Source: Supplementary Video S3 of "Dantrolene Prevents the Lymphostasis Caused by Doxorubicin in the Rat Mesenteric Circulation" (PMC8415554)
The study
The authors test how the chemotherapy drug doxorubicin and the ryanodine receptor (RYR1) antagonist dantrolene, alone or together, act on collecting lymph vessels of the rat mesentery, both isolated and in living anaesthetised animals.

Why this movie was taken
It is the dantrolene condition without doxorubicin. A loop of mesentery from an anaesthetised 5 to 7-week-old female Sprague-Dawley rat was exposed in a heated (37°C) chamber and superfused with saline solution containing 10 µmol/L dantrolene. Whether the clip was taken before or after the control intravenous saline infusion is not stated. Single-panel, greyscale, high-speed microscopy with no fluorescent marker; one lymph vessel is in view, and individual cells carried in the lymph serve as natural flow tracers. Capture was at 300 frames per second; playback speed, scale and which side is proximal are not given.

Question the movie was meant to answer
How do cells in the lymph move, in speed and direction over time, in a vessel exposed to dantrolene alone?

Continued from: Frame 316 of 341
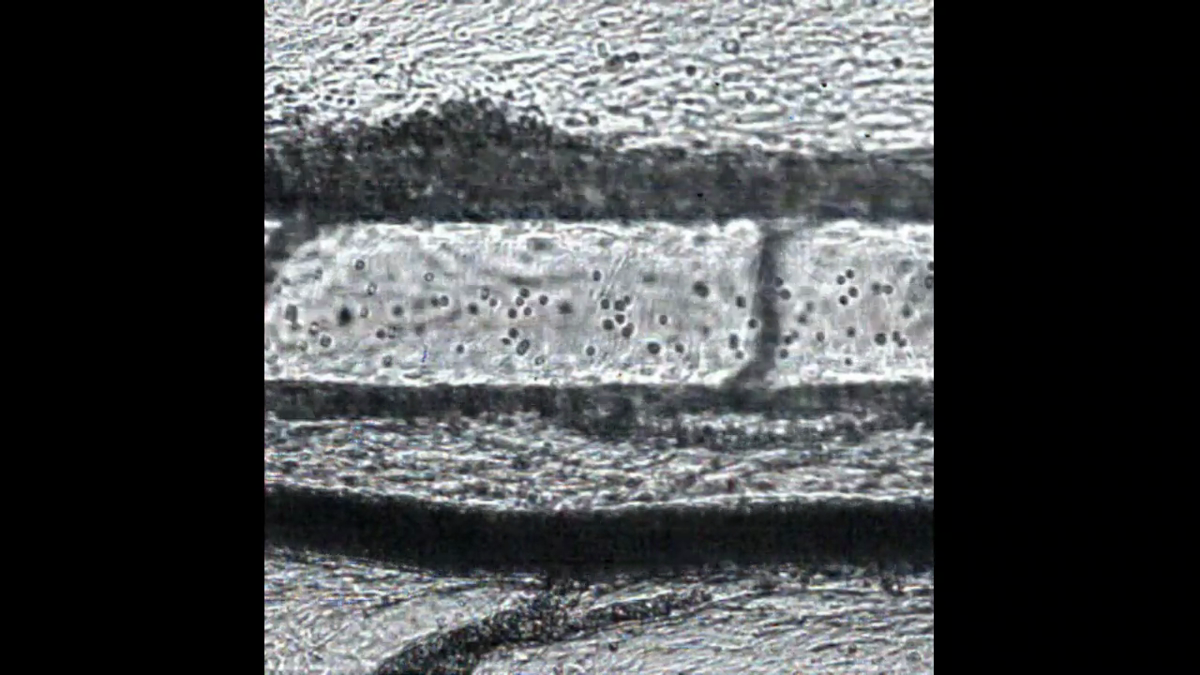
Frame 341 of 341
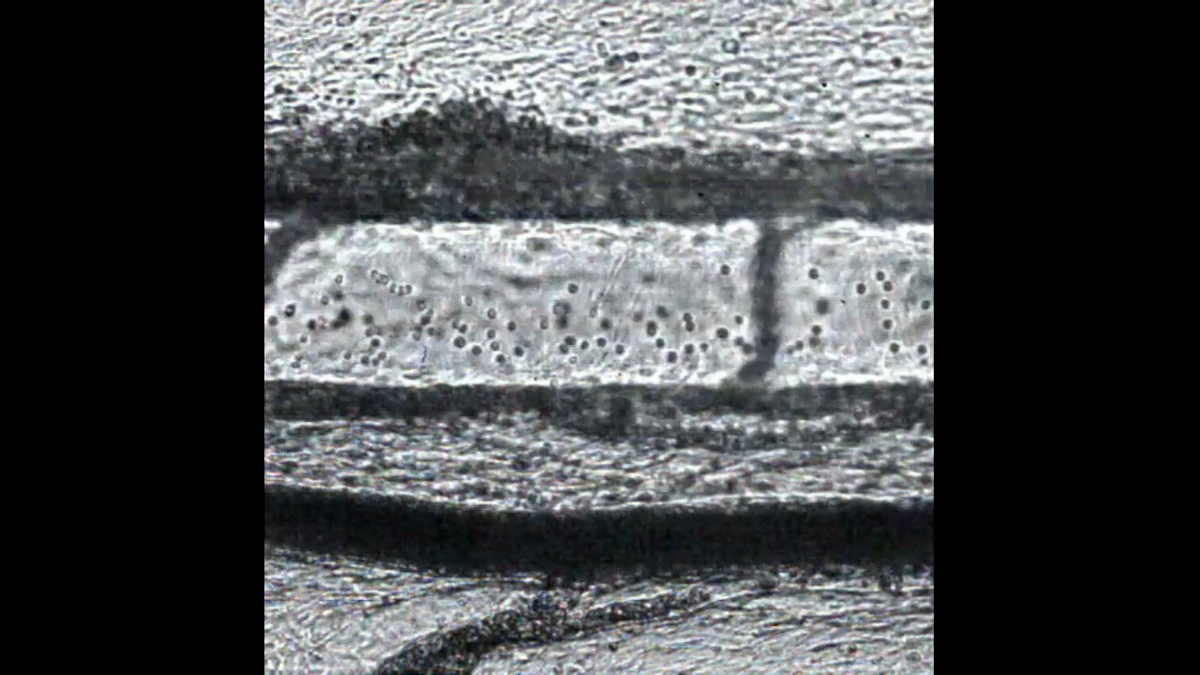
Lymph finishes its backflow and then makes one more strong forward run. Mid-lumen cells drift back about two more cell diameters, nearly stop, then advance one, four and six diameters per frame, and probably reach ten to fifteen before slowing again toward the end. Matching is weak during the fastest part, but its direction is secure as it builds. The bright band widens by up to about 1% as the run proceeds, as if filling from outside.

Cells first spread through mid-lumen, then a batch arrives hugging its usual wall. A short oblique line of about five cells appears upstream, in the sparser half. A loose group sits a little behind that place one frame earlier, and lines seen earlier bunched and straightened as flow reversed, so this is probably neighbouring cells drawn into line by shear and not cells stuck together.

If the regular pulses are breaths, and the faster ripple the heart, the whole movie lasts roughly 15 to 30 seconds, long enough for several lymphatic contractions. It shows pulsatile, repeatedly reversing but strongly net forward, laminar transport in dantrolene, with no visible contraction of this segment. Whether the drug leaves pumping normal needs the control.

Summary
Collecting lymphatics move lymph by phasic contraction of muscle in their walls, and one-way valves keep net flow forward. This segment acted as an open conduit: the bright band containing it changed width by no more than about 3%, so pressure from elsewhere probably drove the lymph.

Lymph moved past the strand in regular pulses, about one every 15.5 frames. Each tended to build gradually, crest and collapse abruptly, often into backflow, as after frames 14, 30, 61, 123, 154, 232, 263, 279, 295 and 311. The backflow is genuine: lymph cells retraced their arrangement while red cells in neighbouring vessels never did, which replayed footage would require. The mesentery shifted in the same rhythm, suggesting breathing. A finer ripple, about every 2.4 frames, also moved the blood vessel edges and is probably the heartbeat. Slower still, strong runs came at about frames 103–108, 190–216, 254–262 and 328–338; the last three accompanied slight widening of the band, as passive filling would.

Those rhythms do not fit 300 stored frames per second. A heart rate of 267 per minute (PMC6910690) or breathing at 88 per minute (PMC5269405) would put the movie at roughly 15 to 30 s.

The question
The movie answers this in large part. Direction: cells travel net forward, with backward steps adding up to less than a tenth of the forward distance, though which end is proximal is unknown. Speed over time: mid-lumen steps range from backflow of up to about five cell diameters per frame, through standstill, to crests of eight to fifteen; larger values near frames 190–193 are weakly supported. If the rhythms are breath and heart, those crests are roughly 1 to 3 mm/s. Speed across the vessel: fairly even through the middle and about a quarter as fast near the crowded wall, as laminar flow with wall drag allows. The segment itself did not visibly contract. With no control here, the movie cannot show whether dantrolene changes flow or leaves pumping normal.

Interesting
1. Cells are often densest along one side of the stream (frames 2, 193, 341) but spread further inward in others (105, 255). An upstream tributary might deliver lymph that stays in its own lanes. The pattern is clear, its cause a guess. Imaging upstream while injecting tracer into one branch would test it.

2. One dark clump upstream of the strand stays fixed while cells pass. It could be leukocytes adhering to the endothelium, or tissue outside the lumen. Its immobility is certain, its location not. Focusing through the wall and labelling leukocytes and endothelium would separate these.

3. Lines of cells form and dissolve. One near frame 154 bunches as lymph reverses and is drawn out again near 180, so its cells are probably not stuck together but are arranged by shear between lanes and depths; the line in frame 341 may be the same. Confidence is moderate. Recording breath and heartbeat alongside the lymph would show whether each reversal follows a breath.

